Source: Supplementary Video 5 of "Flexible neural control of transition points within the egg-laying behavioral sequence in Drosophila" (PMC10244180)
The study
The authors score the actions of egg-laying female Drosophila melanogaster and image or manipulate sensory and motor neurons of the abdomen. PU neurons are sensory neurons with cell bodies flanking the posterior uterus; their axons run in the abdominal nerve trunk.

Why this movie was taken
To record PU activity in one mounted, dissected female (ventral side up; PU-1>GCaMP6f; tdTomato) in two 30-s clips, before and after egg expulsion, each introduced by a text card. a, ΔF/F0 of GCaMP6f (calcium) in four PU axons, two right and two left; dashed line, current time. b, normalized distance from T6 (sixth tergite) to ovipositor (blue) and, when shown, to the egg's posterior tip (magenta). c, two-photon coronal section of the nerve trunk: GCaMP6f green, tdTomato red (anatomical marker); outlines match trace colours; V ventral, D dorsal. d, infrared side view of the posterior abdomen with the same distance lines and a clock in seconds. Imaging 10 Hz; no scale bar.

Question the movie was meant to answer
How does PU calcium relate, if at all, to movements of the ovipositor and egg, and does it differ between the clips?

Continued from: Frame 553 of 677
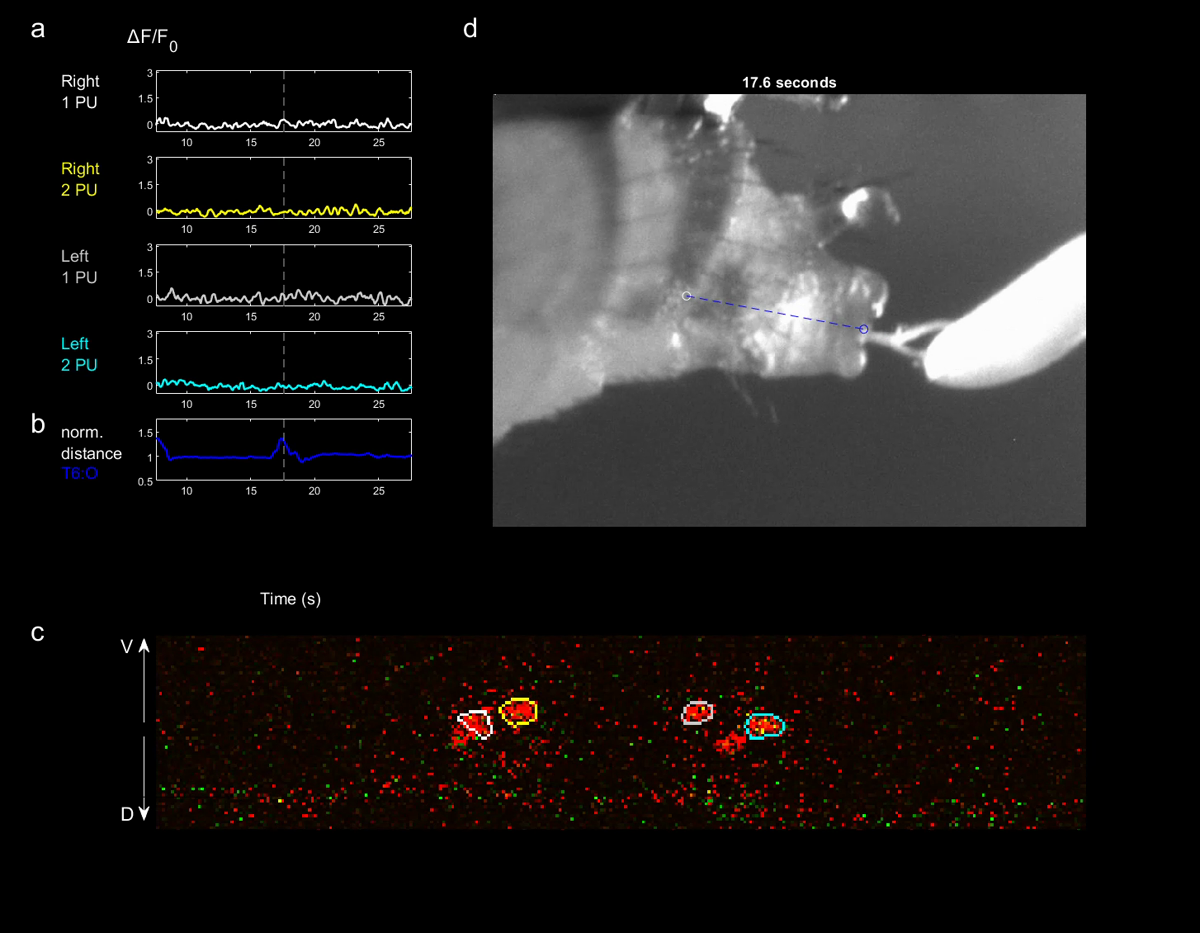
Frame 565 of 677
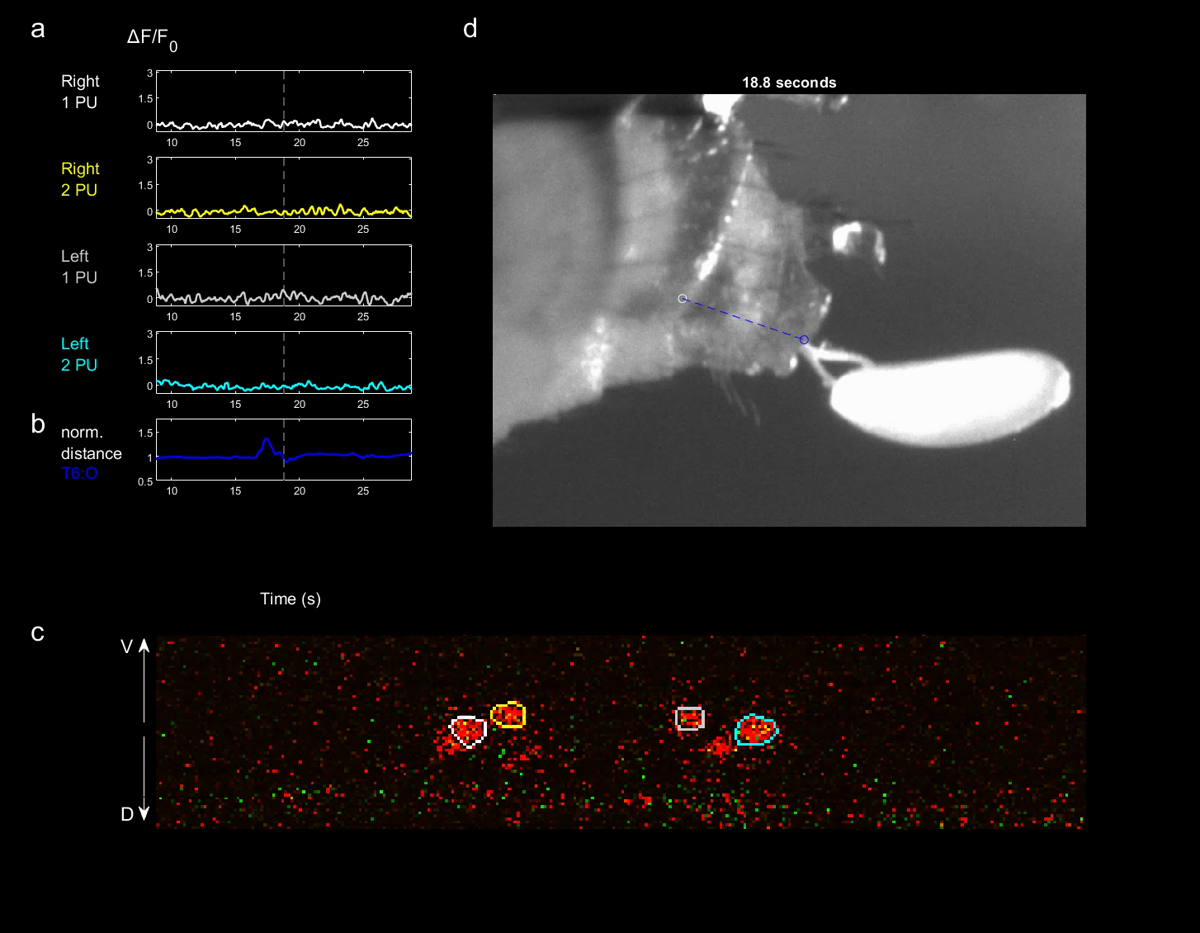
The female pulls her ovipositor back in two steps, and her PU neurons stay near baseline through a second complete cycle without an egg inside. The T6-to-ovipositor distance falls quickly until 18.0 s, holds with a slight rebound until 18.4 s, then shortens again to about 0.9, while the two lobes draw in and the wall covers the bright internal tissue. The pause suggests successive bursts of retractor contraction, or contraction followed by recoil, rather than one smooth relaxation.

The egg follows inward, its free end swinging ventrally. Its appendages stay attached and the exposed length lying side by side shortens, so this cycle has not shed the egg.

All four axons shift slightly dorsally and keep their tdTomato. More than a second after peak extension, no large GCaMP6f rise has appeared. Left 1 reaches only about 0.4, again as retraction ends, so a weak response remains possible, but similar fluctuations occur at rest.

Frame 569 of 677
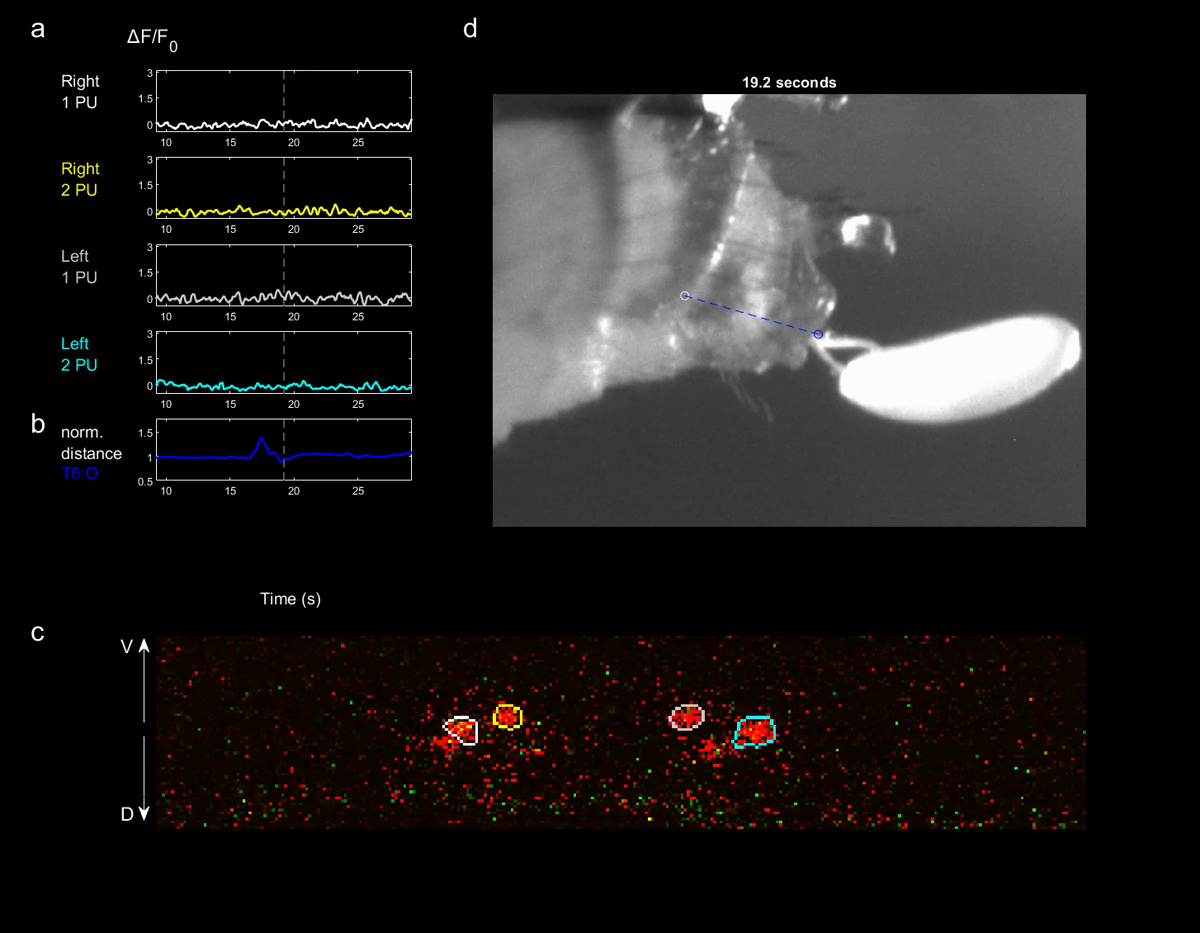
The female ends the retraction at its shortest point and then lets the ovipositor spring back toward its resting length. The T6-to-ovipositor distance stays at its minimum, near 0.9, until 19.0 s, then grows by about 8% within roughly 0.2 s, with T6 nearly still. Release of retractor tension with elastic recoil of the folded wall probably drives this. A small active extension is possible, but the plot simply creeps to about 1.0 over the next 2 s and stays there. The retraction therefore overshot rest. The egg is carried outward on its appendages and its free end swings dorsally, so this cycle still has not shed it.

All four PU axons keep their tdTomato while GCaMP6f stays near baseline, and Left 1 fluctuates up to only about 0.4. A rebound this small is a weak test of stretch, but the abrupt change in direction evidently does not excite these neurons much either.

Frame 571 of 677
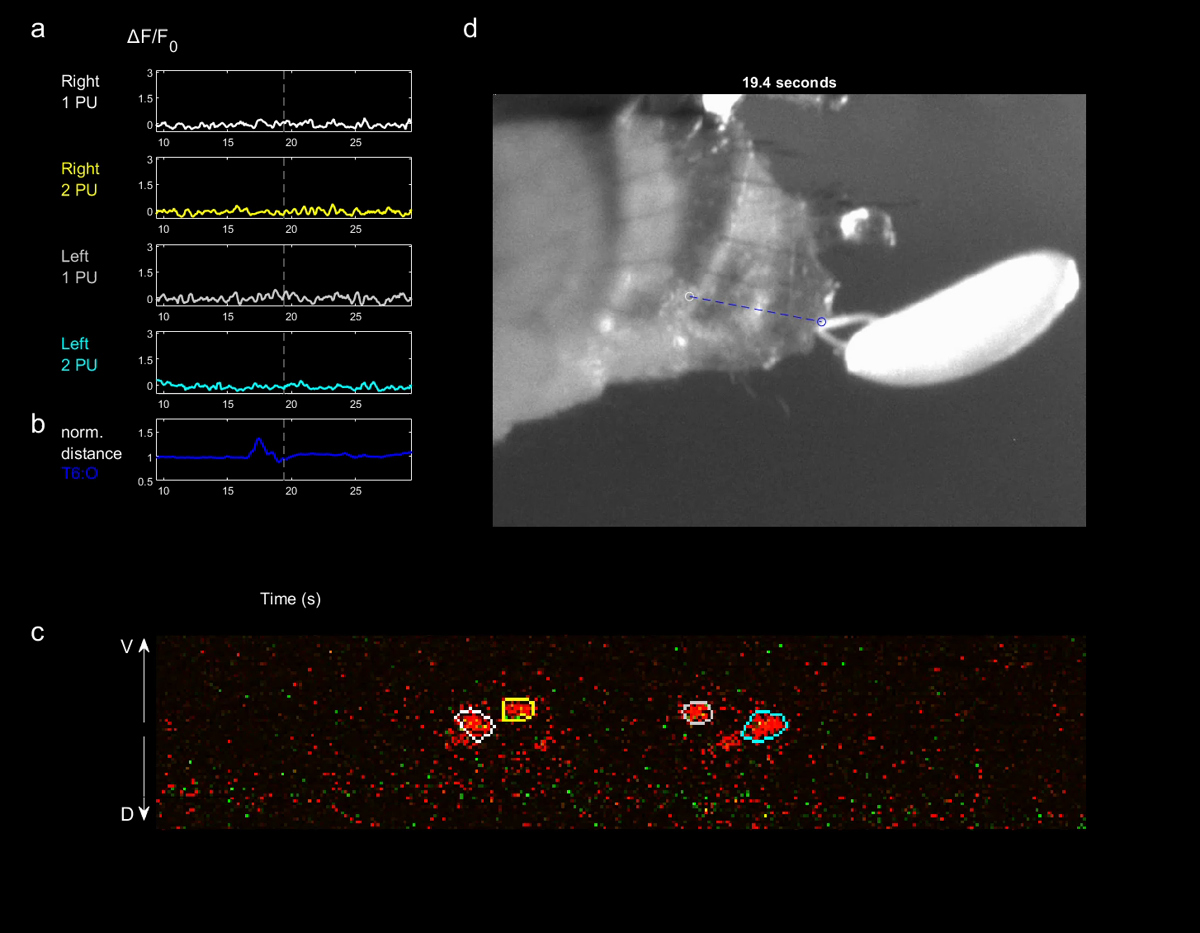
The female has stopped lengthening her ovipositor and now tilts it dorsally. Over 0.2 s its distance from T6 stays nearly the same, perhaps a few percent shorter, while its tip swings dorsally by about 5°. The initial rebound was therefore brief, and the return to about 1.0 takes most of another second. Uneven muscle tone, with dorsal muscles still tense or ventral ones relaxing first, could produce this tilt, as could recoil of a bent wall. The egg rotates dorsally roughly twice as far as the ovipositor, as expected of a passive load on flexible appendages, and it remains attached.

All four PU axons shift together, slightly ventrally and toward the fly's left, so the trunk probably moves with the body. They keep their tdTomato, with GCaMP6f near baseline, and the traces show no large rise afterwards. Reorienting the ovipositor with little change in length thus joins extension and retraction as a weak stimulus when the uterus holds no egg to press on its wall.

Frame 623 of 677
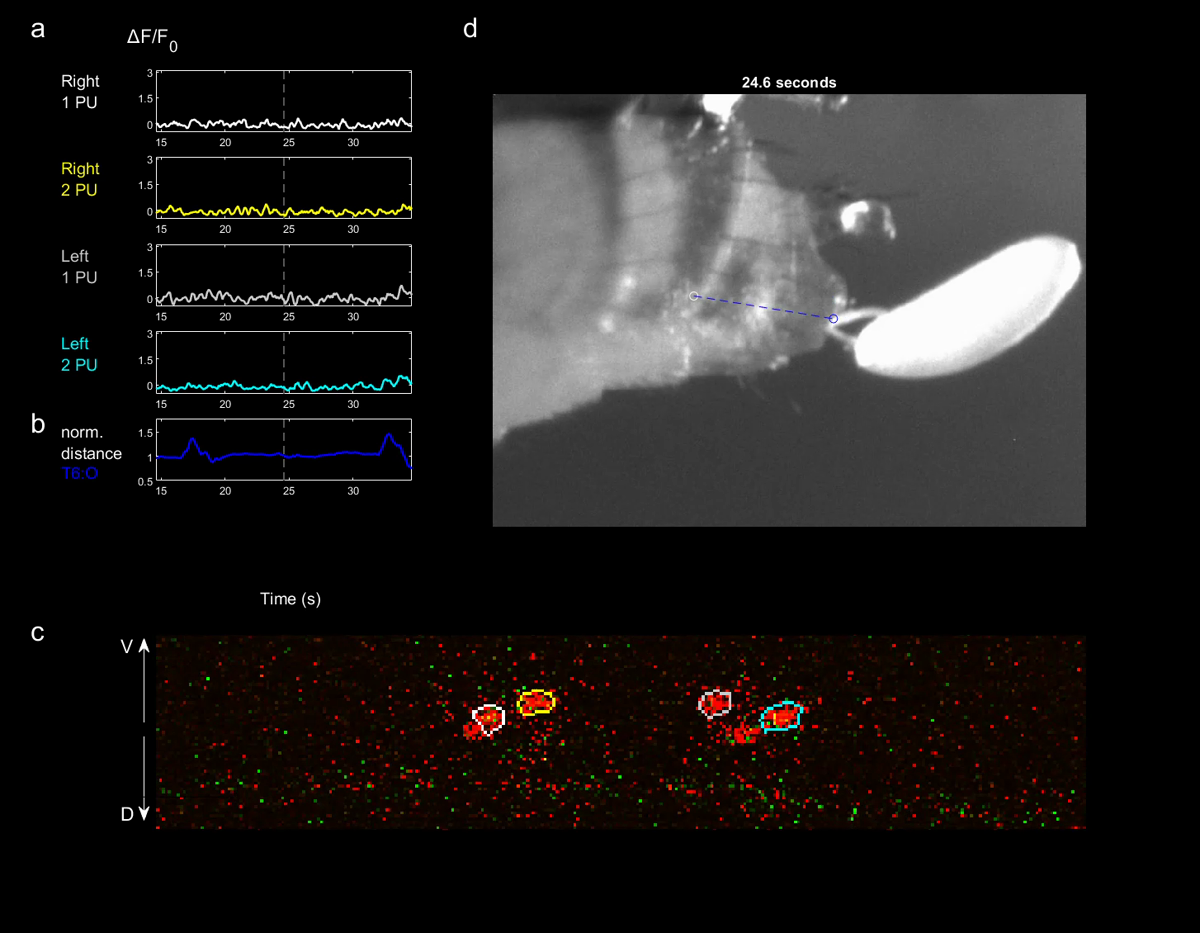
The female lets the ovipositor finish recoiling and then rests, and her PU neurons rest with it. By 20.4 s it has lengthened by about a tenth, to just above 1.0, while continuing its dorsal tilt, probably as retractor tension is released. It then stays nearly still for about 3 s, before a slight retraction of about 5% with a ventral tilt at the end, which may be a brief retractor contraction. The egg remains attached.

All four axons keep their tdTomato with little GCaMP6f. Right 2 reaches about 0.4 near 23 s while the ovipositor is still, which shows how large the resting fluctuations are.

The plots now reveal the size-matched test I wanted: near 33 s the ovipositor extends to almost 1.5, yet Left 1 reaches only about 0.7, Left 2 about 0.5 and the right axons less. This strengthens egg-driven stretch or pressure as the main stimulus. Left 2's sustained rise there suggests that a very large extension may excite PU neurons weakly, so its earlier 0.3 could be real after all.

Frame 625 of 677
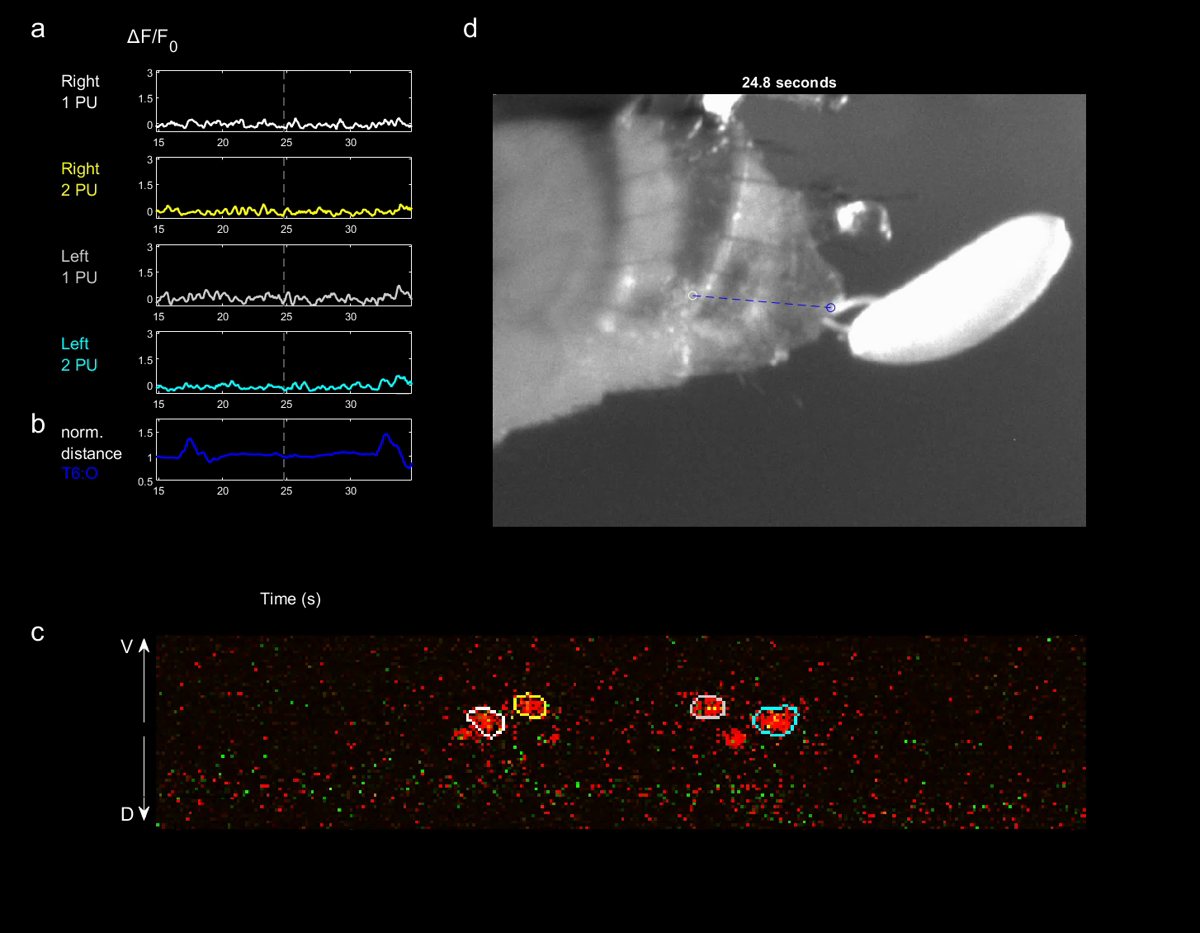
The female makes a brief, small twitch at the end of her abdomen during this rest, and her PU neurons stay quiet. Within about 0.2 s the ovipositor tilts dorsally by roughly 4°, reversing the ventral tilt just before it, and its distance from T6 shortens by only 2 to 3%. T6 barely moves, so probably a short muscle contraction bent the terminal segments, continuing the slight shortening but in the opposite direction. The egg rotates dorsally with the ovipositor by about the same angle, so its taut appendages seem to transmit the movement almost rigidly here, without the larger passive swing seen earlier.

All four PU axons shift slightly dorsally and toward the fly's right, probably because the twitch pulls on the nerve trunk. They keep their tdTomato with little GCaMP6f. Left 1 rises to about 0.4 just afterward, within its resting range. The twitch is too small to test stretch strongly, but fast movement alone evidently excites these neurons little.

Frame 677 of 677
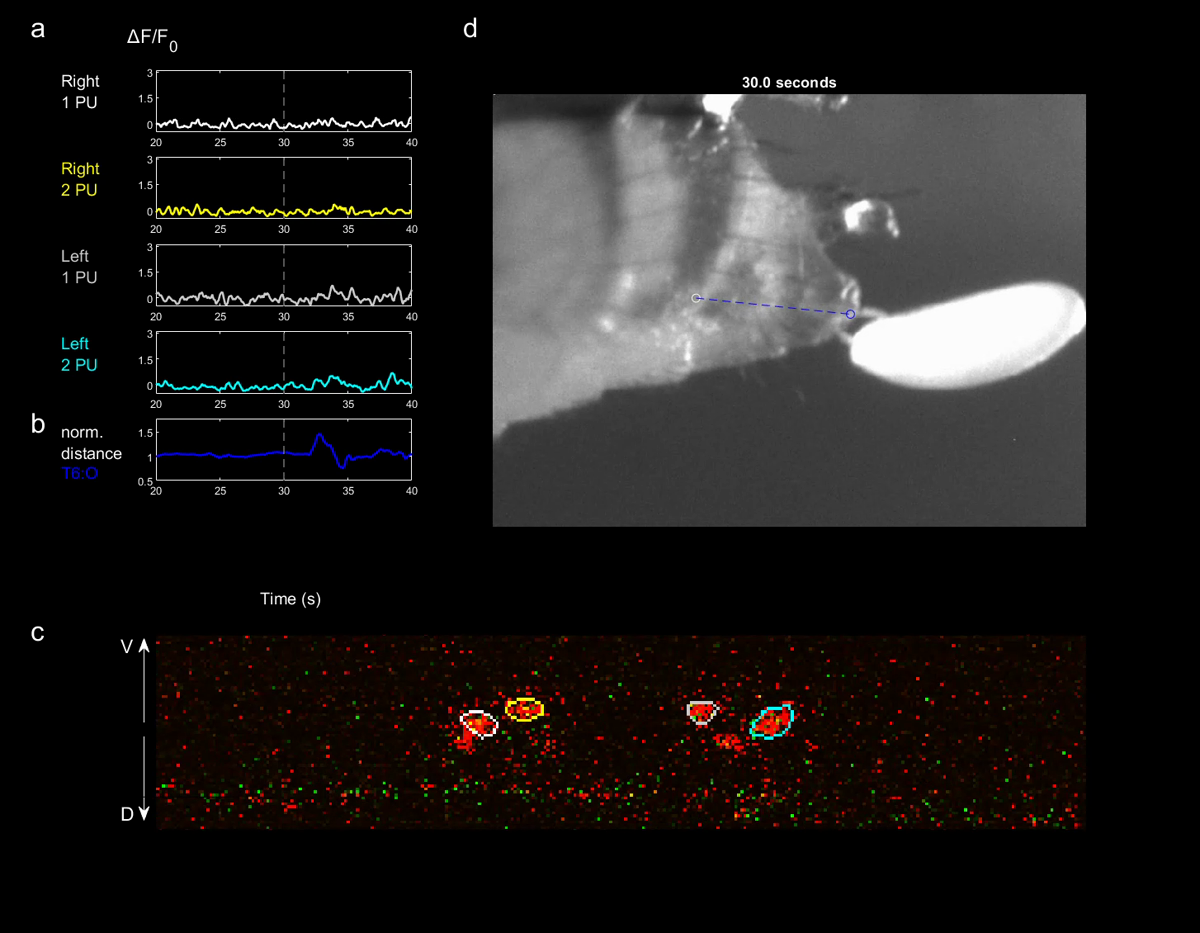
The female eases her ovipositor outward by about a tenth over 5 s, then her clip ends at rest, with the PU neurons still quiet. Much of the gain is a rebound from the twitch; a further 5% comes between 28.4 and 29.2 s as the tip tilts ventrally and the egg swings farther ventrally on its attached appendages. This is probably falling retractor tone plus a small active bend. All four axons keep their tdTomato with little GCaMP6f.

The plots, now reaching 40 s, show Left 2 near 0.7 around 38.5 s, about a second after the ovipositor peaked at only about 1.1. Its 0.5 after the far larger 33-s extension is therefore no sign of a response that grows with extension; both may be fluctuations.

In this female, PU calcium thus rose strongly only during rapid movements made with an egg inside, above all when the egg was forced outward. It stayed low when the egg rested or crept slowly, and when the empty tract extended comparably. This fits sensing of egg-driven stretch or pressure, though reduced PU excitability after laying remains possible.

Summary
The female pushes an egg from the uterus through the ovipositor, and PU neurons flanking the posterior uterus send signals up the abdominal nerve trunk. Before expulsion, the plots first show a small retraction and re-extension near −2.6 s, with Right 1 reaching nearly 2. She then made strong pushes near 6, 19 and 29 s. In each, the ovipositor lengthened to about 1.55–1.7 and the egg tip passed its marker; GCaMP6f rose in all four axons, with Right 1 reaching about 2.8 and then about 3. Each push failed: the egg retreated over several seconds, and calcium fell to baseline while it rested inside. Expulsion itself was not shown.

In the second clip, the laid egg hung by its appendages. She retracted sharply near 0.2 s and extended to about 1.4 at 7.6 and 17.4 s, yet PU calcium stayed near baseline while tdTomato persisted. The plots add an extension to almost 1.5 near 33 s, with at most 0.7. PU neurons probably sense stretch or pressure when an egg is forced through the posterior tract.

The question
PU calcium rises when an egg is forced outward, about 0.3–0.7 s after movement begins in the first and third pushes, and stays low when the egg rests or the ovipositor moves without an egg inside. Frames 109, 193, 277 and 335 show the pushes and recoveries; 451–461 and 547–565 show comparable movements with little response. Distance is scaled identically in both clips, so they differ clearly. The study's companion recording (Supplementary Video 4) fills the gap: PU calcium rose during a complete expulsion and returned to near baseline within about 2 s of the egg's exit, and an extension to only about 1.26 with an egg inside raised Right 1 above 3. The size of the extension therefore does not explain the difference. The mechanism is answered only partly: egg and ovipositor moved nearly together, and the small early rise began before the egg tip had moved appreciably. This is one female with fixed clip order, so reduced PU excitability, or less forceful contraction without a load, could contribute. Stretch was inferred, not measured.

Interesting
1. One failed push left the egg farther out: its resting tip moved from about 0.55–0.6 to 0.9, and the ovipositor from 1.0 to 1.2, after the second push. The third push added nothing, which speaks against a ratchet that gains ground each time; the wall may instead have yielded once, or the egg may have reached a second stable position. The shift is clear, its cause unknown. Imaging uterine muscle calcium while displacing a dummy egg would test this.

2. PU calcium did not follow egg position: resting at 0.9 was silent, and in the second push two axons began falling while the egg was still out. Speed or pressure seems to matter: a slow creep of the egg from 0.6 to nearly 0.8 was silent, yet a quicker, slightly smaller shift near −2 s gave Right 1 nearly 2. This could mean rate sensitivity, a high stretch threshold, adaptation or easing pressure. I am moderately confident; controlled uterine inflation with ramps and held steps would separate them.

3. Large extensions recurred roughly every 10–15 s both before and after laying, despite little PU activity afterward. The rhythm may be centrally generated, or driven by other sensors detecting the attached egg, though in the companion recording the ovipositor stayed almost still for about 30 s with a laid egg at its opening. The later extensions may also be abdominal contortions, which increase within seconds of expulsion in freely laying females and accompany ovulation (PMC10713638). With so few cycles, confidence is low. Removing the egg promptly, imaging the oviduct for ovulation, or silencing PU neurons before laying would test this.

